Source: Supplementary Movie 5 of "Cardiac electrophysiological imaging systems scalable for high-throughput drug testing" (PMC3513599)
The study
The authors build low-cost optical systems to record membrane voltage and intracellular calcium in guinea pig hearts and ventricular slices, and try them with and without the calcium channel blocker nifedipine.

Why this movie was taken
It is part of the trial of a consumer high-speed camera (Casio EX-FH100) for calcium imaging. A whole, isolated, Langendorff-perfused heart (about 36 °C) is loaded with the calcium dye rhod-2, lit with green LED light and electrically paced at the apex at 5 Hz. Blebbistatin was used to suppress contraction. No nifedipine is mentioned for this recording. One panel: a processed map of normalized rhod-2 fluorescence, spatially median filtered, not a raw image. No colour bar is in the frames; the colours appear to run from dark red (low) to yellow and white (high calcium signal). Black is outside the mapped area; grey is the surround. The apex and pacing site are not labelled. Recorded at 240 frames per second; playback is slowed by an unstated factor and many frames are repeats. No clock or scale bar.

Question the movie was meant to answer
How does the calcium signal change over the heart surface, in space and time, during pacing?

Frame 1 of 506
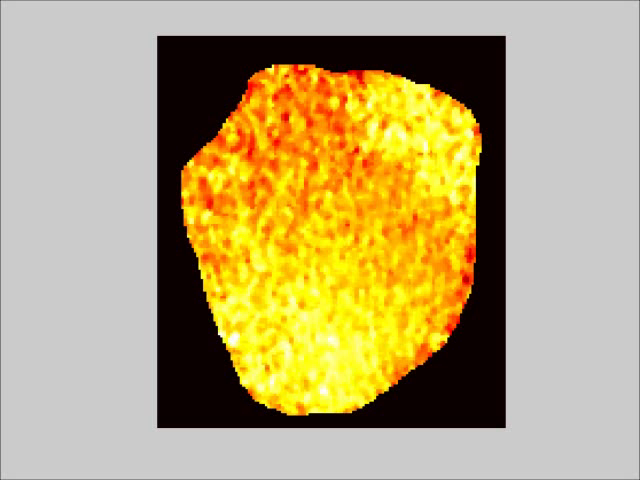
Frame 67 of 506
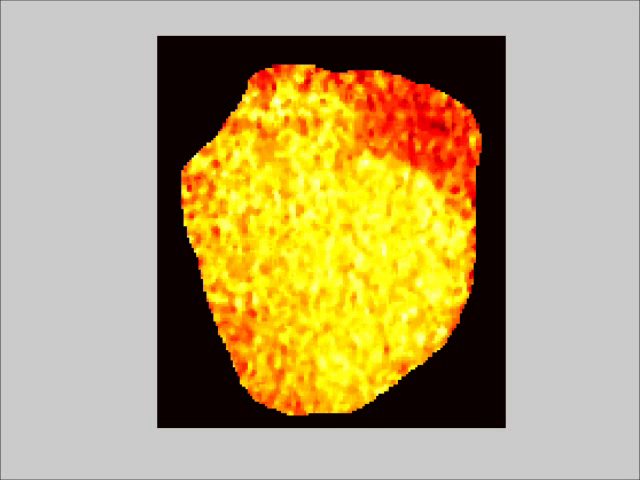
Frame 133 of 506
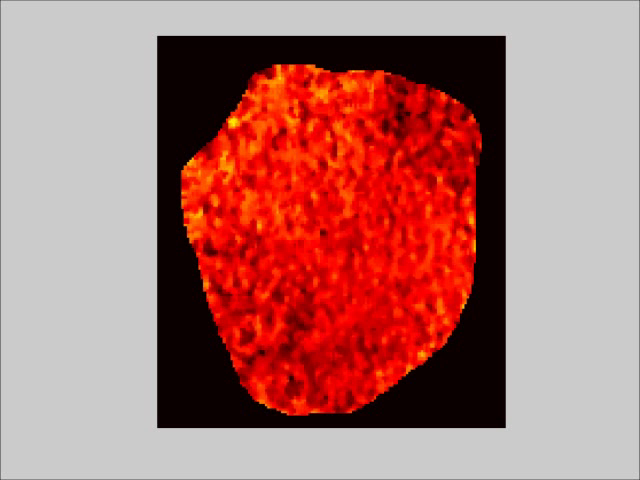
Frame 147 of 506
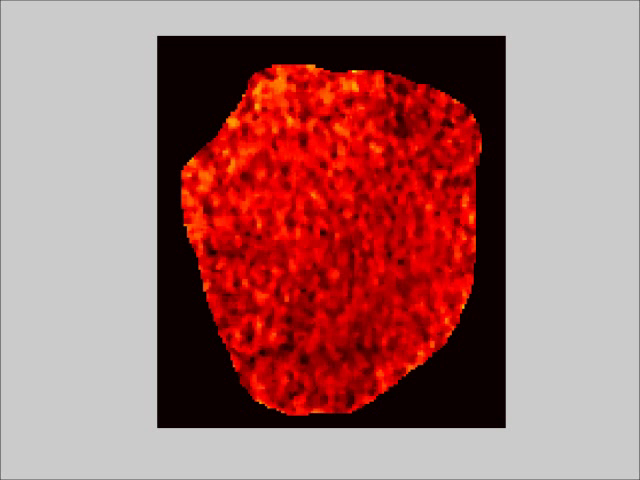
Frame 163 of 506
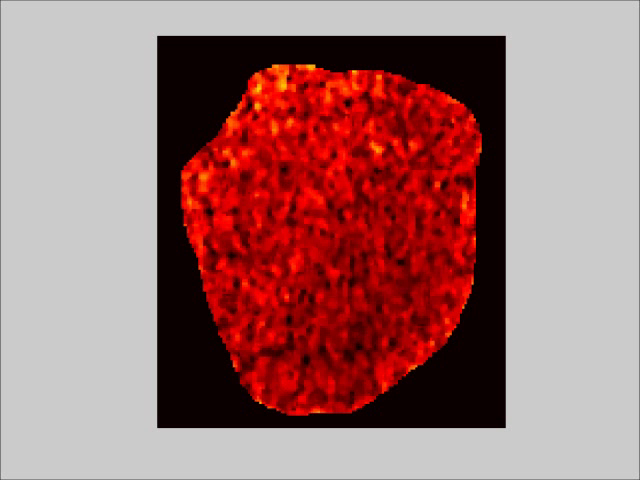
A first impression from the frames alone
A sharply bounded patch, probably atrium, cycles independently of the paced ventricle. Seen: the patch is high in frame 1 while the ventricle is rising, and low behind a sharp border at the next ventricular peak (frames 260-303). It fires alone during ventricular recovery (frames 332-373) and is low again at the next peak (frame 505). Each time the same ventricular phase meets a different patch phase. The ventricle does not visibly respond to the patch's beat, and the patch does not respond to the paced beats. Inference: this is an atrial appendage in its own rhythm, with neither AV nor retrograde conduction evident. The background mentions only apical pacing. If so, one optical map reports two uncoupled pacemakers, and averaging the whole surface would mix them.

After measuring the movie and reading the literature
Atrium keeps its own beat during ventricular pacing
In one isolated guinea pig heart whose ventricle was paced 5 times per second, a small patch at the base, almost certainly an atrium, beat evenly about 3.1 times per second for six beats, with no fixed delay to the ventricular beats.

A shoulder patch at the base of this one apex-paced guinea pig heart beats at its own rate. The processed Movie 5 shows it clearly but briefly: about 421 ms, two ventricular beats and one full patch upstroke. That is too little to call two rhythms independent.

Movie 6, the unprocessed recording of the same heart, holds nine ventricular upstrokes at 200 ms intervals and six patch upstrokes at 320 ms (3.1 Hz). The time scale is inferred from the 5 Hz pacing, but the ratio is not affected. Patch beats fall at phases 0.91, 0.52, 0.13, 0.74, 0.34 and 0.94 of the ventricular cycle. Eleven of twelve combinations of region and threshold recover the same six beats, with interval SD 1.2-2.8 ms. Three equally dim ventricular areas lack the patch frequency. The Movie 5 event matches the Movie 6 beat at 373 ms: both follow the apical upstroke by 104 ms.

No label says atrium. The paper's sinus-rhythm recordings of other hearts serve as control: the matching region fires before the ventricle in 2 of 2 beats in Movie 3 and 5 of 5 in Movie 4, by 52-60 ms, and in Movie 1 in voltage and calcium. Patch transients are also shorter, about 64 against 101 ms. I infer an atrial appendage with high confidence. Its pacemaker, probably the sinus node, is untested.

What is seen is the lack of one-to-one or simple-ratio following. The period ratio, 1.602-1.606 depending on region, does not exclude 8:5, and the sixth beat nearly repeats the first phase; six beats cannot tell coincidence from locking. Retrograde failure is supported by nine paced beats with no fixed-delay response. Antegrade failure rests on one informative atrial beat, at 373 ms, after which the mid-ventricle stayed quiet until the next paced beat. Concealed penetration of the AV node under fast ventricular pacing would suffice, so AV block need not be invoked and cannot be ruled out.

Fig. 4c displays the dark patch, but the passages and captions I read do not name or time it. This is ordinary AV dissociation during ventricular overdrive. A clinical report shows the same logic with an unchanged atrial rate (PMC7834042). What remains is an optical example with measured intervals and a practical warning: a whole-surface average mixes two rates, and a single-beat figure hides it.

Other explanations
1. Ventricular region with exit block (3:2, 2:1 or Wenckebach): against, ratio 1.602-1.606 and even 320 ms intervals. About 2%.
2. 8:5 locking or a repeating retrograde pattern: cannot be separated by ratio, and the sixth beat does nearly repeat the first phase, as 8:5 would predict. Against it: five even intervals at different phases, and no known mechanism. About 3%; a chance near-8:5 ratio between a fixed pacer and a free atrium is likelier.
3. Processing artefact of Movie 5: against, signal present in unprocessed Movie 6 and absent from equally dim controls and from the reflective bath object. Below 1%. Per-pixel normalisation does exaggerate the patch (21-38 raw counts against 95-126).
4. Appendage motion instead of calcium: blebbistatin was used, fast rise and slower decay favour calcium, but motion was not measured. About 3% as main source; it would still report atrial beats.
5. Complete AV block from damage: compatible and not separable here. About 10-15% as a contributor.

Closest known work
Nearest opened: PMC7834042 (passages read). In a patient with atrial tachycardia (cycle length 340 ms), ventricular overdrive pacing gave AV dissociation with an unchanged atrial rate. Same: paced ventricle and an independent atrium. Differs: human, tachycardia, electrograms, and the unpaced atrial rate was known. Left as new: only an optical calcium example in one isolated guinea pig heart, with intervals measured.
PMC7252768 (abstract only): intact retrograde conduction despite AV block; the opposite state.
PMC10036810 (opened at passages): rabbit AV-node model with direction-dependent conduction.
PMC3167353 (opened at passages): same group's rat mapping of sinus and ectopic beats; no dissociation in passages seen.
PMC8971487 (opened at passages), PMC6593233, PMC10663365: isolated mouse or guinea pig hearts; nothing on dissociation in passages seen.
Established knowledge: AV dissociation when the ventricle is driven faster than the sinus node without retrograde conduction is textbook. Ten searches covered open papers only.

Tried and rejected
Judging locking from Movie 5 alone: rejected, about two ventricular cycles. 3:2 locking (300 ms) was live until Movie 6 gave 320.5 ms.
Results against or weakening my reading: other patch regions moved the ratio to 1.602-1.605, so my earlier 3.5-sigma case against 8:5 is withdrawn. The lower-right patch region has interval SD 2.8 ms, so the modulation limit is a few ms, not 2 ms. Noise crossings: many in the top-left patch region, one in the mid region at low threshold, one in Movie 4's upper left. Base-to-apex delay drifts from 14 to 19 ms over early beats; not tied to patch phase and near the sampling limit, unexplained. A small ventricle-timed bump remains in the patch. The top edge beside the patch carries both rhythms.
Regressing out ventricular traces left the patch beats intact. No propagation direction within the patch could be read. First loading attempt ran out of memory.

